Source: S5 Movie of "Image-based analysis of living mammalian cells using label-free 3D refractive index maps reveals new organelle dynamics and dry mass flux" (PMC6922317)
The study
The authors use holo-tomographic microscopy, a label-free method that maps refractive index in 3D with low-power 520 nm light, and develop image analysis to measure organelles and whole cells in living mammalian cells.

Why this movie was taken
It follows many intracellular structures at once in unlabelled living cells; no drug treatment is stated. Ten panels, labelled in the frames: 1 to 8 are mouse embryonic stem cells (mESCs), 9 and 10 are mouse preadipocytes. Grey level reports refractive index, presumably brighter for higher; there is no fluorescent marker. In such images the paper identifies the nucleus, nucleoli and lipid droplets, but the panels carry no structure labels. The views are probably 2D maximum projections of 3D volumes (used for the analysis, not stated for the movie). The caption gives 1 image per min. Each panel has its own clock (h:min:s), starting at 0 and ending at different times, from 1 h 36 min (panel 4) to 9 h 32 min (panel 1). No scale bar.

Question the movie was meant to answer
How do the structures inside each cell move over time, if at all, and how does this vary between cells?

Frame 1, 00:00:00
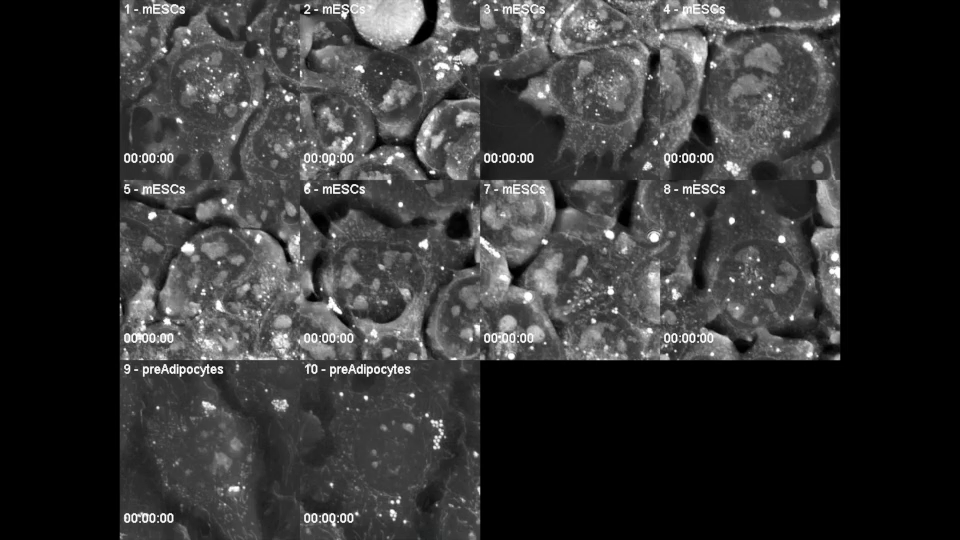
Mouse embryonic stem cells sit packed against their neighbours in panels 1 to 8, while the two preadipocytes look more spread, with fine threads that are probably mitochondria. Contrast comes from refractive index, which largely follows dry mass. Lipid droplets therefore stand out as very bright beads, and RNA- and protein-rich nucleoli as broad, irregular bodies in a darker nucleoplasm.

In living cells generally, motors carry droplets and mitochondria along microtubules, actin shapes the cell edge, and the nucleus is held by cytoskeletal links that can also push, drag or turn it. The movie tests which structures move separately and which move together. Nucleoli are useful landmarks here: if they keep their spacing while changing position together, the whole nucleus has moved.

The central cells appear to be in interphase, as most have a traceable nuclear outline and all have nucleoli. In panels 1, 3, 7 and 8, small granules cluster within the nuclear outline; these are probably cytoplasmic organelles above or below the nucleus, merged by projection. The panel 3 cell extends finger-like processes into free space, and a dense, rounded cell borders panel 2, perhaps mitotic or dying. Preadipocyte droplets form tight groups beside the nucleus. This is the starting arrangement; one frame cannot show motion.

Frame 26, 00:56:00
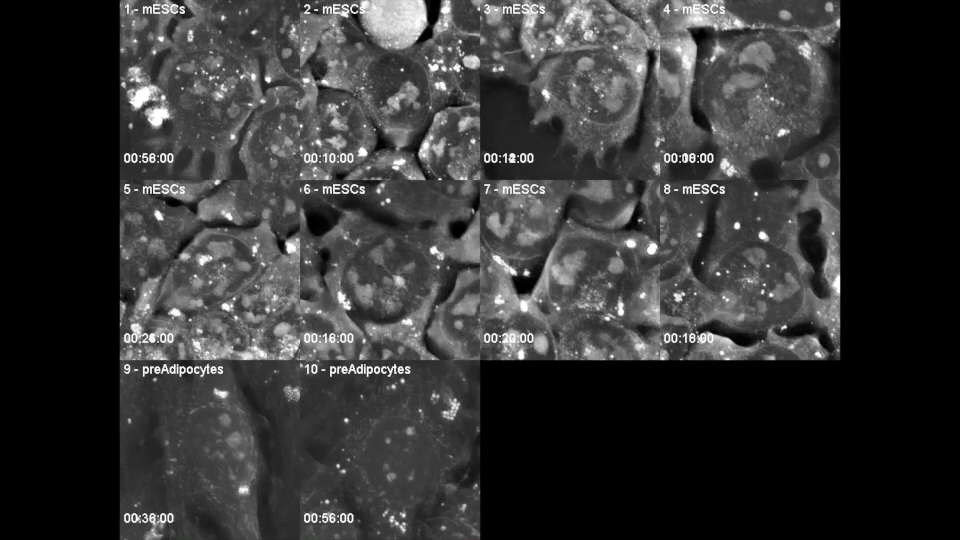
Organelles and cell edges rearrange within minutes, while most nucleoli keep their identity and shift less. Panel clocks now differ, from about 8 min (panel 4) to 56 min (panels 1 and 10), so displacements cannot be compared directly. The exception is preadipocyte 9, whose two largest nucleoli travel together up one flank within about 37 min, an early sign that its nucleus is turning.

In panel 3 the cell steadily withdraws its broad protrusion within about 12 min, carrying a bright granule toward the nucleus and leaving thin spikes, while the nucleus barely moves. Actomyosin contraction after loss of adhesion would probably do this, with the spikes as retraction fibres. In panel 7 a gap opens between neighbours as their borders draw apart, and the granules overlying the nucleus regroup.

The panel 10 preadipocyte keeps its droplets loosely together, but the row beside the nucleus spreads, then repacks into a compact cluster. The droplets can therefore move relative to one another, probably through motors and cytoplasmic stirring. Nucleoli in panels 2 and 4 are nearly unchanged over 10 min or less, as is the dense rounded cell in panel 2.

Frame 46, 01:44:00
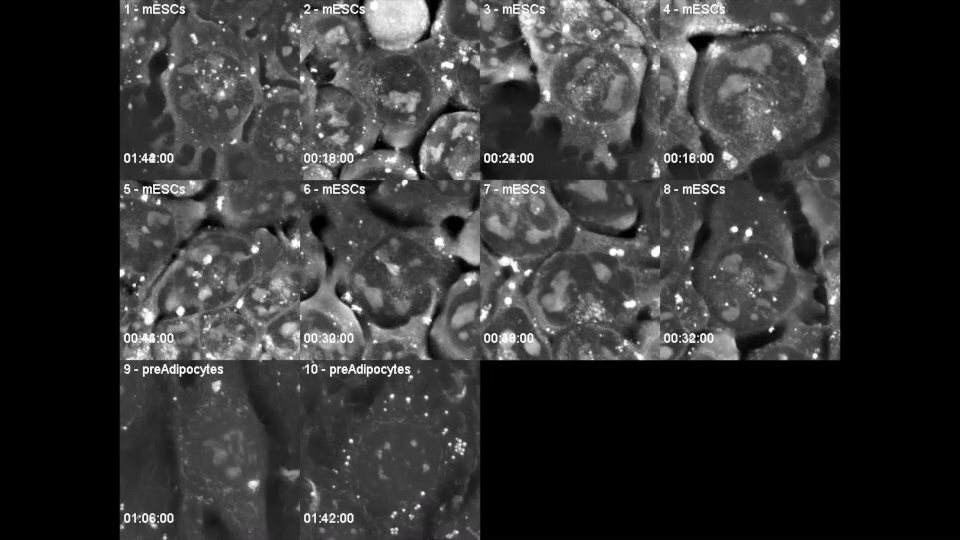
The nucleus of preadipocyte 10 turns as a unit. From about 1:06 its separate nucleoli keep their spacing but swing together clockwise, by about 70 to 90 degrees by 1:42: the large one at the upper right descends the right flank while the left-hand pair rises. Fixed spacing with changing position means whole-nucleus rotation, probably through motors or flow acting on the envelope. The packed droplet cluster beside it slides down the same flank in the same sense, then breaks up, so droplets share some of this motion and also scatter individually.

The gap in panel 7 closes again by about 36 min as a neighbour fills it, while granules gather over one side of the nucleus. This suggests that these borders fluctuate through protrusion and contraction rather than separating permanently. The panel 3 cell loses more of its broad side protrusion but keeps a branched process at its free edge.

Panel 2 may be starting something similar: its lobed nucleolus goes from oblique to nearly horizontal within 8 min, a clockwise change, although reshaping could contribute. Nucleoli in panel 3 change their apparent spacing, but show little net rotation.

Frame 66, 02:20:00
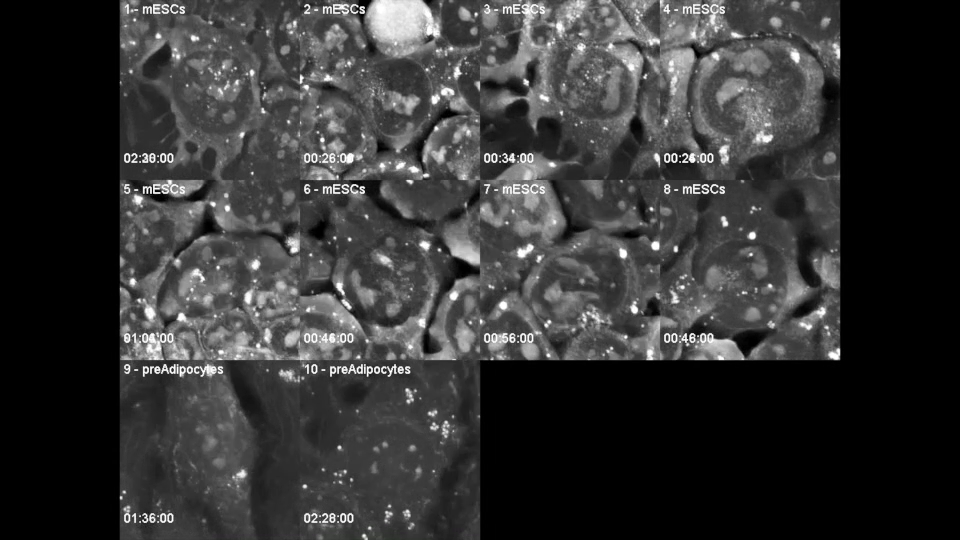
More nuclei begin to turn within their cells. In panel 8, from about 32 min, the nucleoli start to shift together counterclockwise, roughly 30 degrees by 46 min, at similar spacing, while two bright droplets above the nucleus stay almost in place. The nucleus is therefore turning inside a cell whose large droplets do not follow.

In panel 7, from about 40 to 56 min, the compact upper nucleolus becomes an elongated bar and the larger one extends across the nucleus, while the granule cluster stays at the lower nuclear margin. A slow turn with some tilt would show the nucleoli from the side, and dynein and kinesin pulling on the nuclear envelope could drive it. Nucleolar reshaping remains possible, since projection hides depth. Panel 2's bar-shaped nucleolus tilts further clockwise, but slowly.

Preadipocyte 10's nucleus carries on clockwise until about 2:08, then pauses. Its separate droplets regroup into clusters around the nucleus by 2:28, so the earlier break-up was reversible, consistent with motor transport and transient droplet contacts.

Bright granules in panel 4 gather in the granular region beside the nucleus, perhaps drawn along microtubules toward the centrosome. The panel 3 cell broadens its free-edge process into a sheet with gaps, so withdrawal has given way to local spreading.

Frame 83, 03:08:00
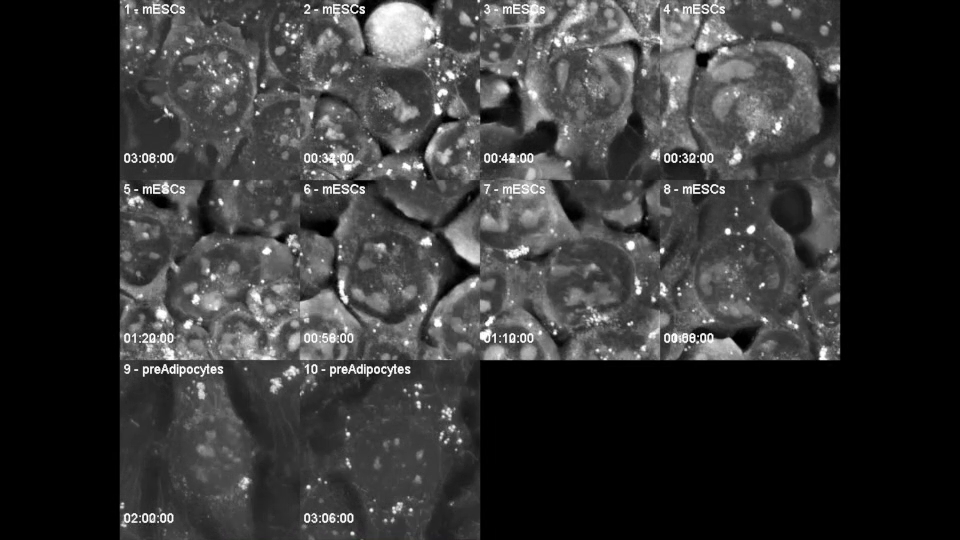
Turning now involves several nuclei, and in panel 4 the cytoplasm takes part. Between 24 and 32 min panel 4's two large nucleoli begin to shift counterclockwise with similar spacing. The bright granules that had gathered beside the nucleus split, and one group travels round the nuclear edge in the same sense, so nucleus and organelles may be moving together. Cytoskeletal motors pulling on the envelope or a circulating cytoplasm could drive this; drag from the changing cell shape could contribute, since the cell's borders pull away from neighbours at two places.

Panel 8's nucleus turns faster, about 50 degrees counterclockwise in 13 min, as each nucleolus moves round to its neighbour's place. Panel 3's nucleoli also shift counterclockwise, by about 20 degrees. In panel 7 the two nucleoli form roughly parallel bars and turn only slowly, while the granules stay at the nuclear margin.

In preadipocyte 10, droplets repack into a tight group, then spread again along the nuclear flanks by 186 min. Its nucleoli swing a little further clockwise until about 2:54 and then start back, so this nucleus can reverse direction. Recurrent droplet clustering is expected from bidirectional transport and brief contacts.

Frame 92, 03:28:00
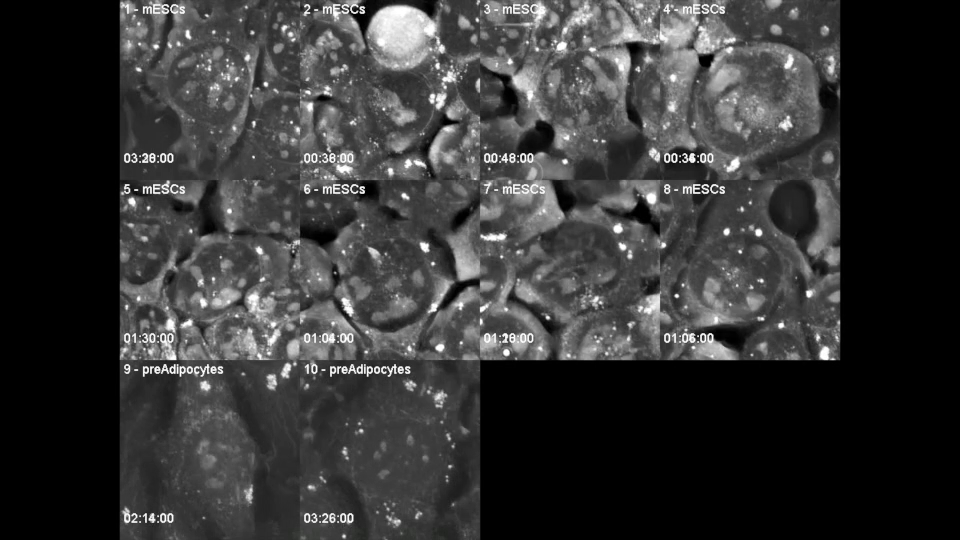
Nuclei keep turning, and preadipocyte 10 has reversed. Between about 3:06 and 3:26 its nucleoli swing back counterclockwise by roughly 40 degrees at constant spacing, undoing part of the earlier clockwise turn. This nucleus oscillates rather than spins one way, as if opposing pulls on the envelope alternate. The droplets on one flank form a chain along the nuclear edge, then partly regroup at its upper end.

Panel 8's nucleus turns another 30 degrees counterclockwise in about 6 min, close to 5 degrees per minute, so its rotation is sustained. In panel 4 the nucleoli move on in the same sense, and the granule group keeps travelling round the nuclear edge with them.

In panel 7, between about 70 and 76 min, the two parallel bar-shaped nucleoli give way to several thin, oblique bodies while the granules stay clustered at the lower margin. Tilting under cytoskeletal pull is probable, but nuclear deformation or nucleolar reshaping could look the same in projection. The recorded field also jumps at about 1:15, so the sudden displacement toward the upper neighbour is not cell movement.

Cell contacts stay dynamic: in panel 2 the gaps beside the central cell narrow, probably by spreading, whereas in panel 3 one widens along its flank.

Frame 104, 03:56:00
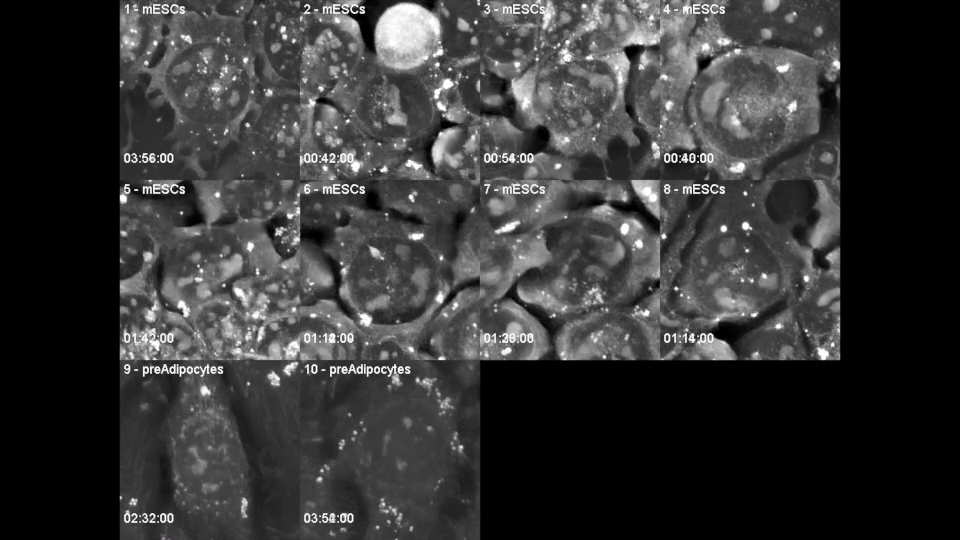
Nuclei turn counterclockwise in panels 4, 5, 6 and 8, and in two of them cytoplasmic structures go the same way. In panel 6 the long nucleolus swings from the bottom of the nucleus to its right flank within about 8 min, while the granule streak slides along the lower margin in the same sense but by less. In panel 4 the two large nucleoli move down the left side as a granule group climbs the right. Nucleus and cytoplasm therefore seem coupled, though not locked, as expected if motors or flow turn both.

In panel 5, the large nucleolus at the lower nuclear margin swings obliquely upward over about 12 min as other nucleoli shift with it, so this nucleus is turning too. The cell is also spreading into the gap above it, so cytoplasmic drag could add to motor pull. Panel 2's nucleolus becomes more upright within 6 min, which is a turn in the opposite, clockwise sense.

In panel 7, the nucleus becomes indented as dense cytoplasm presses beside it and a broad nucleolus replaces the thin oblique ones, while granules remain at its lower edge. This strengthens the case for nuclear deformation alongside tilting.

Preadipocyte 10's scattered droplets line up along one flank, another transport-like rearrangement, although a shifting cell margin could help align them.

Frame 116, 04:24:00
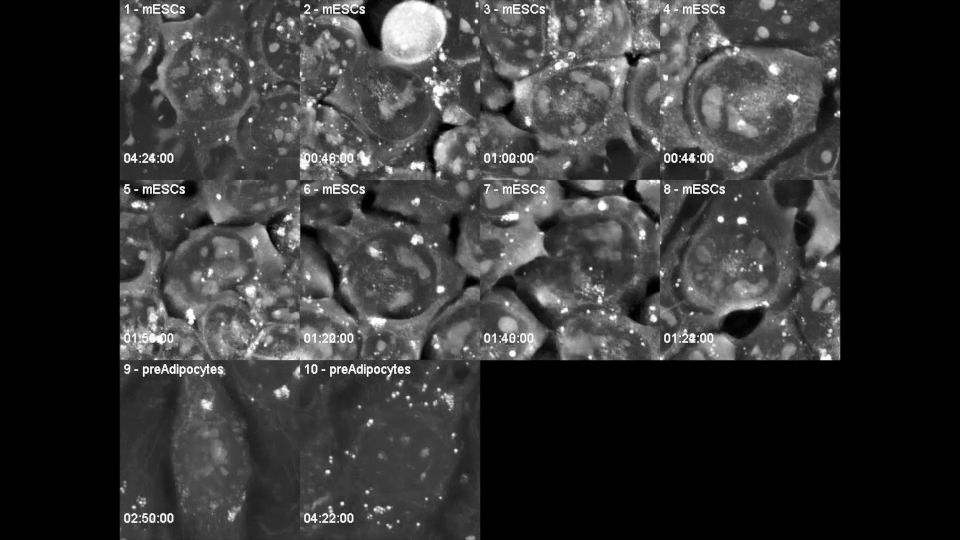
Rotation is now sustained in several nuclei, and cells differ in its direction. In panel 6 the long right-hand nucleolus continues counterclockwise up the nuclear flank, while the granule cluster shifts along the lower margin in the same sense but more slowly, so nucleus and organelles are partly coupled. In panel 2 the nucleolus goes the other way: from upright it becomes V-shaped and then a broader oblique body within 6 min, a clockwise turn with some change of profile. In panel 4 two droplet groups move round the nuclear edge in the same sense as its nucleoli.

Preadipocyte 10's nucleus reverses again: its nucleoli swing clockwise by roughly 75 degrees in 27 min. Its droplet rows and clusters separate mostly into single droplets meanwhile, without turning as far, so their scattering is a separate movement, probably along microtubules.

In panel 7, nucleoli become stacked bars on one side while the granules stay at the lower margin.

In panel 8 a rounded gap opens beneath the central cell over about 8 min, probably by border retraction, as the space at its upper right shrinks; the nucleus above keeps turning through this, by about 30 degrees. Panel 3 instead fills in much of the space beside its sheet, so local spreading continues.

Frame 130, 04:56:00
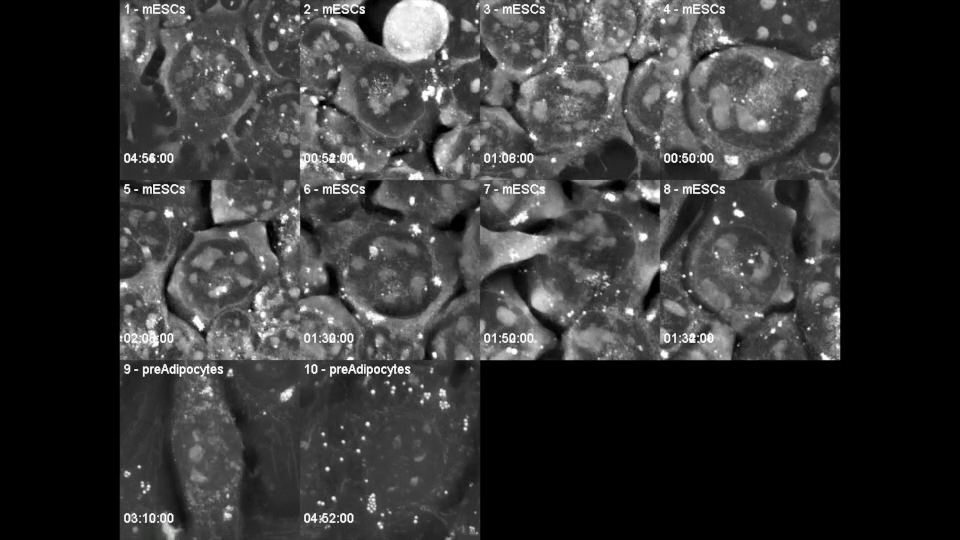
Nuclei keep turning while borders remodel on their own schedule. In panel 8 the gap beneath the central cell closes within about 6 min of being wide open, so that retraction was transient, like the one in panel 7. The nucleus meanwhile turns a further 50 degrees or so counterclockwise, which argues against the gap driving the rotation. Panel 3 does the opposite at its edge: the space beneath its cell widens over 8 min. Actin-driven protrusion and actomyosin contraction probably alternate at these edges.

Panel 6's long nucleolus travels on from the right flank to the top of the nucleus, and a second body takes its place on the right, so the nucleus has turned by about a quarter in 10 min. In panel 7 the stacked nucleoli become an oblique group toward the upper left as the left neighbour narrows into a pointed process; the granules remain clustered low over the cell.

Preadipocyte 10's nucleus continues clockwise by about 70 degrees. Its lower droplets pack tightly while those on the left flank stay separate, so clustering is local. In preadipocyte 9, bright granule clusters above and below the nucleus disperse as its nucleoli swing counterclockwise from the top to the left side, so both preadipocyte nuclei turn.

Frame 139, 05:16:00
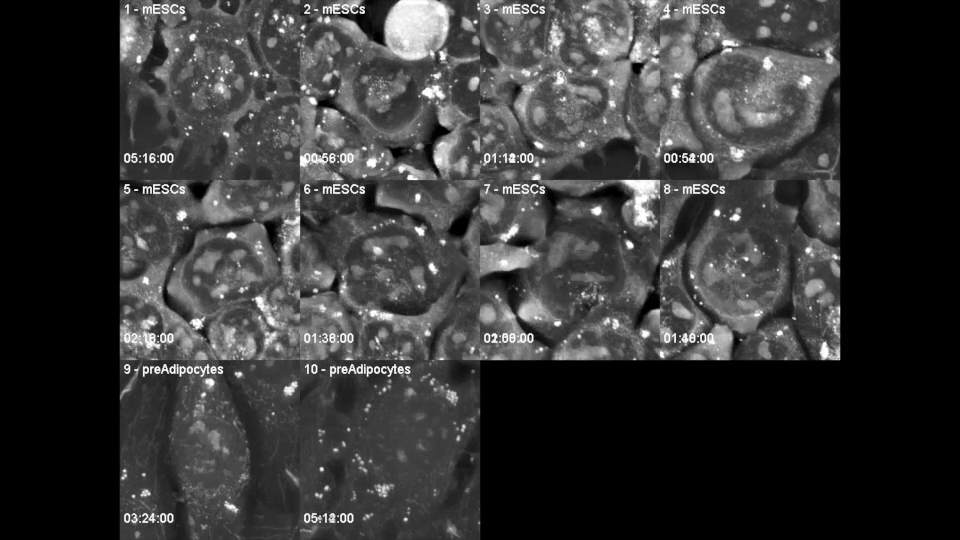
Nuclear rotation continues most clearly in panel 8: over about 6 to 8 min the broad right-hand nucleolus moves to the top of the nucleus and other bars take its place, a counterclockwise turn of about 50 degrees. Since it began, this nucleus has completed more than one full turn, so the drive must be persistent rather than a single tug.

In preadipocyte 9, nucleoli gathered low on the left reappear as an upper group with thin bars below as the nuclear region widens. A large turn would explain this, but the step between is too fast to follow each nucleolus, and flattening could contribute. Panel 1 changes much less in 20 min.

In panel 7 the oblique nucleoli become a bent upper body and a separate horizontal bar, and the indentation eases, consistent with continued tilting and some relief of local squeezing. The granules stay low over the cell, still uncoupled from the nucleoli. The recorded field jumps at about 1:56, so the apparent arrival of a very dense, granular body at the upper right, perhaps a dying cell or its debris, is largely a change of view.

In preadipocyte 10, the packed lower droplets loosen into a broader cluster while others spread around the nuclear margin, again showing reversible association.

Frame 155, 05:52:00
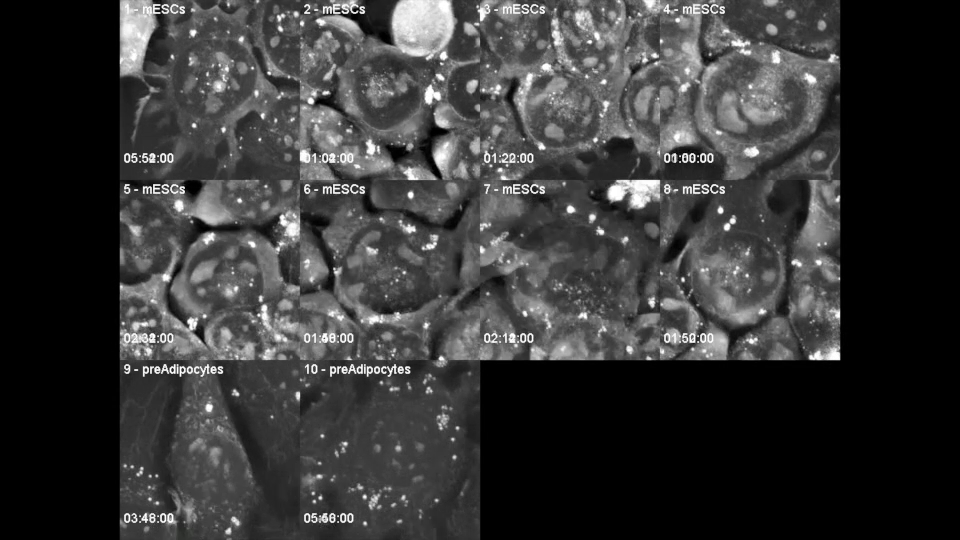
Panel 3 joins the turning nuclei. Between about 74 and 82 min its left nucleolus swings to the bottom while the horizontal upper one moves to the upper left and tilts. Both move counterclockwise inside a rounded outline, with granules remaining over the centre, so motor pull on the envelope probably turns the nucleus, rather than nucleoli migrating separately. Panel 8 turns another 50 degrees or so in the same sense and panel 5 about 25. Panel 4, by contrast, has nearly stopped after its quarter turn, and its nucleoli lie as nested crescents.

In panel 7 the horizontal lower bar shortens and climbs the right flank while the broad left-hand body moves down, so this nucleus is turning counterclockwise as well; the granules stay low. A cleft opens beside the lower-left neighbour until about 130 min. The field jumps again just after 2:12 and the frame shown there overlays two moments, so its indistinct nucleoli and scattered granules are not a real change in the cell.

Preadipocyte 9 gradually tapers above its nucleus, probably through edge retraction. Preadipocyte 10's droplets spread into a looser lower band, another reversal of clustering.

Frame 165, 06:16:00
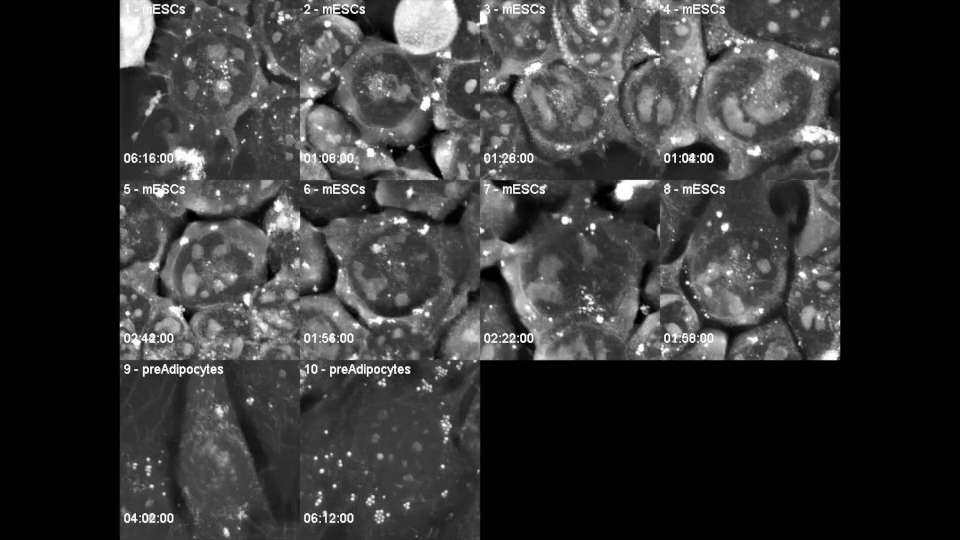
Panel 3's nucleus makes its fastest turn: between about 1:20 and 1:26 its nucleoli sweep roughly 70 degrees counterclockwise, so the long bar that lay at the top now stands on the left and the compact one passes along the bottom. That is over 10 degrees per minute, far quicker than the surrounding cell changes shape, so force is probably applied to the nucleus itself. Granules still sit over its centre.

In panel 7 the nucleoli are broad, compact bodies again and keep moving counterclockwise, the right-hand one now reaching the top. The granules remain a cluster low over the cell, and gaps lie along both flanks.

In panel 5 the nucleoli continue counterclockwise, while the dense cytoplasm on the right flank narrows and a gap opens there by about 2:42, probably by edge retraction. Bright droplets outside the nucleus start to follow in the same sense. Panel 4's nested crescents separate over about 4 min into an oblique bar and a broad band, so partial overlap in projection probably helped create that pattern.

In preadipocyte 10, the loose lower band breaks into separate droplets and small rosettes, another reversible regrouping. A very dense, granular body arrives abruptly below panel 1's cell, perhaps debris, without obvious disruption of its nucleus.

